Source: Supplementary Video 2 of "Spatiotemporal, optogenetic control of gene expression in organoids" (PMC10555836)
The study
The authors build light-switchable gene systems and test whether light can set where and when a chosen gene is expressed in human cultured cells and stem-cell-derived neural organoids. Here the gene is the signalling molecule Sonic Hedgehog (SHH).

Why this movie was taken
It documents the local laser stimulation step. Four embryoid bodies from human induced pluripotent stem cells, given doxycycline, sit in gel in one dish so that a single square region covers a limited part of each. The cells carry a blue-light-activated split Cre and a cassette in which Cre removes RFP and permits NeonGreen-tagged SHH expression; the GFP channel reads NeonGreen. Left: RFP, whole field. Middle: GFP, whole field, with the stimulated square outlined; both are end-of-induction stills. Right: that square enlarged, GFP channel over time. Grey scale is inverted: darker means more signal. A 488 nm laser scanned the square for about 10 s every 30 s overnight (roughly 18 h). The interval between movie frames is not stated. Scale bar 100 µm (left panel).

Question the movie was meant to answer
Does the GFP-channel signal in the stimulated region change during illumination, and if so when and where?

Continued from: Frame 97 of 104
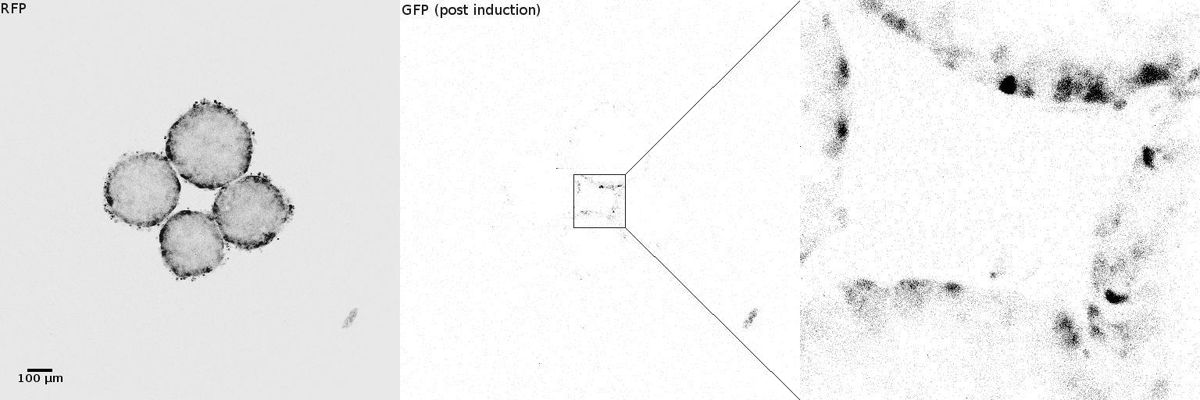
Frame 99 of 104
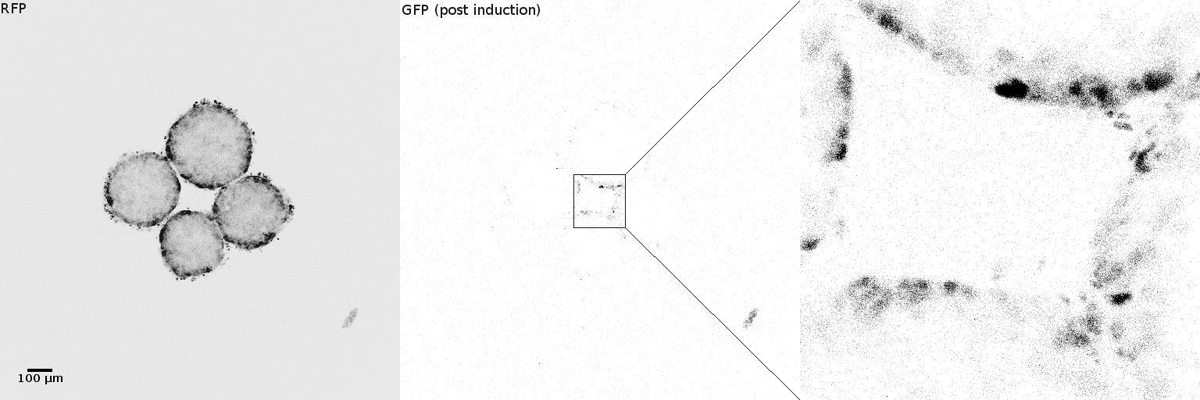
The NeonGreen-SHH cells keep reshaping, and the lens-shaped cell on the right-hand body ends its pause. It resolves into a compact lobe and a weaker one at frame 98, then into a curved body with short arms at 99. This could be a living cell deforming or extending protrusions, or a cell blebbing as it dies; the arms make a simple passage through focus less sufficient as an explanation.

Where the largest body approaches that neighbour, a small spot becomes a hook at 98 and several short pieces by 99. Shed fragments or thin protrusions crossing the focal plane are both plausible, and no continuous bridge is visible.

In the largest body, the strongest cell broadens, then becomes a flattened profile about 17 µm long. Its partner may have returned alongside it, as before, or the cell may have spread.

A compact spot appears low on the left body at 98 and persists, close to where a cell had faded to a streak by frame 94. That cell has probably come back into focus, since fresh synthesis would be gradual. The punctum off the lower body fades, while the row of cells on that body's surface strengthens.

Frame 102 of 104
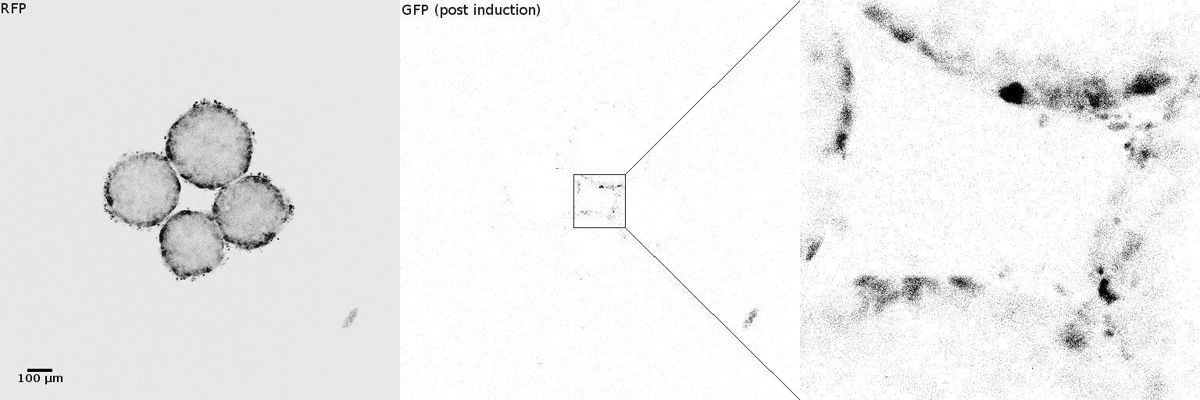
The NeonGreen-SHH cells hold their territory to near the end of illumination, but one of them is probably breaking up. On the right-hand body, the cell that had grown short arms separates into several spots about 4-6 µm across at frame 100, and by 102 only a punctum and a weaker irregular cluster remain. This failure to regain a single outline favours apoptotic blebbing, so my frame 94 reading of a living cell moving through focus now looks less secure. The short pieces between this cell and the largest body stay almost in place, more like lodged fragments than protrusions briefly crossing focus.

The lower body's row of positive cells goes on strengthening, by about a quarter, and signal now reaches just beneath the surface, as expected if induction there is still building.

The largest body's strongest profile shows two lobes at 101 and one compact mass at 102, consistent with its pair overlapping again. Near the lower body, a compact cell shifts toward the gap and elongates into a curved bar with small puncta nearby at 102; migration, deformation or early blebbing could explain it.

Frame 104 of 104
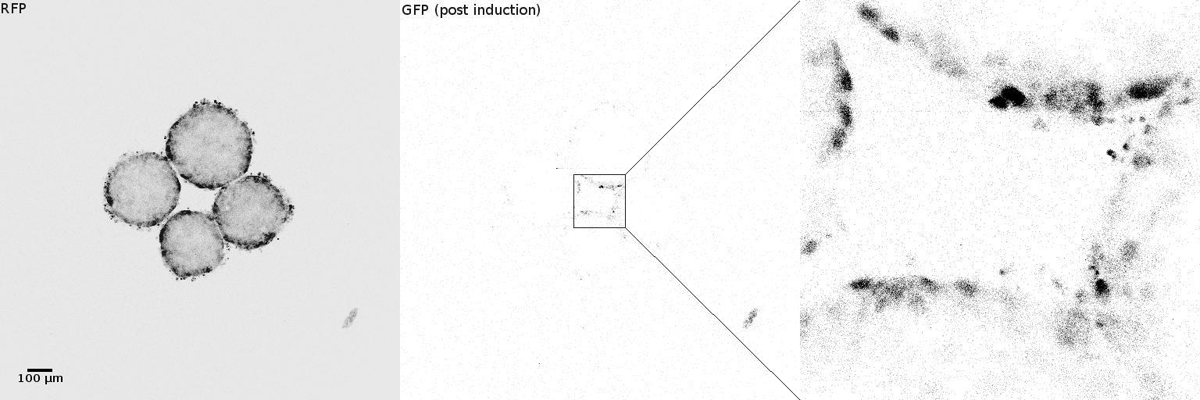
Illumination ends with NeonGreen-SHH cells still lining the gap-facing edges of all four embryoid bodies, while the cell breaking up on the right-hand body disperses further. At frame 103 it is several separate spots. By 104 it has left small puncta about 3 µm across, one of them double, lying toward the gap, and a pale rounded patch. This strengthens the case for apoptotic fragmentation, though without a death marker shedding by a living cell remains possible.

Near the lower body, the curved bar shortens to a compact spot, with a chain of puncta beside it at 104, so blebbing now looks likelier than migration. The largest body's strongest pair shows a notch at 103 and two lobes at 104, again two cells overlapping.

Overall, signal rose from about frames 18 to 21 within illuminated tissue and kept rising, latest and most steeply along the lower body. At the end-point, illuminated rims are roughly nine times brighter above background than unlit rims. That supports local, light-dependent induction, but light stress may be killing some cells, and SHH signalling itself was not measured here.

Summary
Blue light reassembles split Cre in these pluripotent cells. Cre cuts out the RFP segment, and the permanently edited cassette then expresses NeonGreen with SHH. Detection waits on recombination, protein synthesis and fluorophore maturation. Times here assume even frame spacing over about 18 h. The illuminated tissue was silent at frame 14 (about 2.5 h). The first cell-sized signals appeared around frames 18-21 (3-3.5 h), and positive cells were probably present in all four embryoid bodies by frame 40 (7 h). Cells came on at different times, as expected if each recombines independently. By frame 53 (9 h) signal lined the gap-facing edges, with about 30% of the final rise in mean signal reached, and by frame 74 (13 h) about 60%. Growth then continued: the positive area expanded by a further 40% or so, as the lower body's rim strengthened about fivefold and a row of cells came into view on the largest body's flank at frames 88-89. Overall signal rose more slowly after about frame 92 (16 h). Meanwhile individual cells reshaped, moved through focus and sometimes fragmented. The gap stayed clear apart from puncta near tissue and a very slight, even rise that could be scattered light. The movie does not show recombination, SHH secretion or SHH signalling directly. If NeonGreen is split from SHH by a T2A peptide, as in a closely similar published cassette (PMC8604999), it marks producing cells, not the position of SHH.

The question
Yes, the GFP-channel signal in the stimulated region rises during illumination. It is near background in frames 1-14, detectable from about 18-21, obvious by 53 and strongest at the end, in cells at the inward edges of all four bodies. The movie answers when and where within the square clearly, although absolute times depend on the unstated frame interval. It only partly answers whether light caused the change. At the end-point, illuminated rims are about nine times brighter above background than unlit rims, and the companion movie of a flat cell layer shows a similar lag and a sharp signal border at its square. In the similar published system, fewer than 1% of cells turned on without light or doxycycline (PMC8604999). But here there is no unlit time course or control without doxycycline or Cre, so stress autofluorescence remains possible. The RFP still cannot show loss of RFP over time, and RFP is no weaker in the illuminated rims than elsewhere, as expected if few cells switched or old RFP persists.

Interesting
First, positive cells concentrate in a thin rim, although the square also covers deeper tissue. RFP is rim-heavy in unlit tissue too, so loss of deep signal to scattering, or stronger expression at the surface, may account for part of this; surface cells may also receive more light or doxycycline. The pattern is fairly certain, the cause is not. Clearing and sectioning, with staining for Cre and NeonGreen, would separate these.

Second, some positive cells break into puncta, especially on the right-hand body in frames 98-104. Prolonged blue light or SHH overexpression may be killing them, or they may be shedding vesicles. In the similar published system, 24 h of pulsed blue light did not raise caspase-3 signal (PMC8604999), but the light dose here may differ. I am moderately sure of the fragmentation and unsure of death. Live caspase and membrane markers, with illuminated Cre-negative and NeonGreen-only controls, would test this.

Third, the right-hand and largest bodies' edges advance into the gap by roughly 15-20 µm between frames 53 and 104, and by about 25 µm from their faint autofluorescent outlines at the start. Growth, settling or drift could explain it. My confidence is moderate, because the cells marking the edge change over time. Whole-field RFP or brightfield time-lapse, with beads in the gel, would distinguish these explanations.

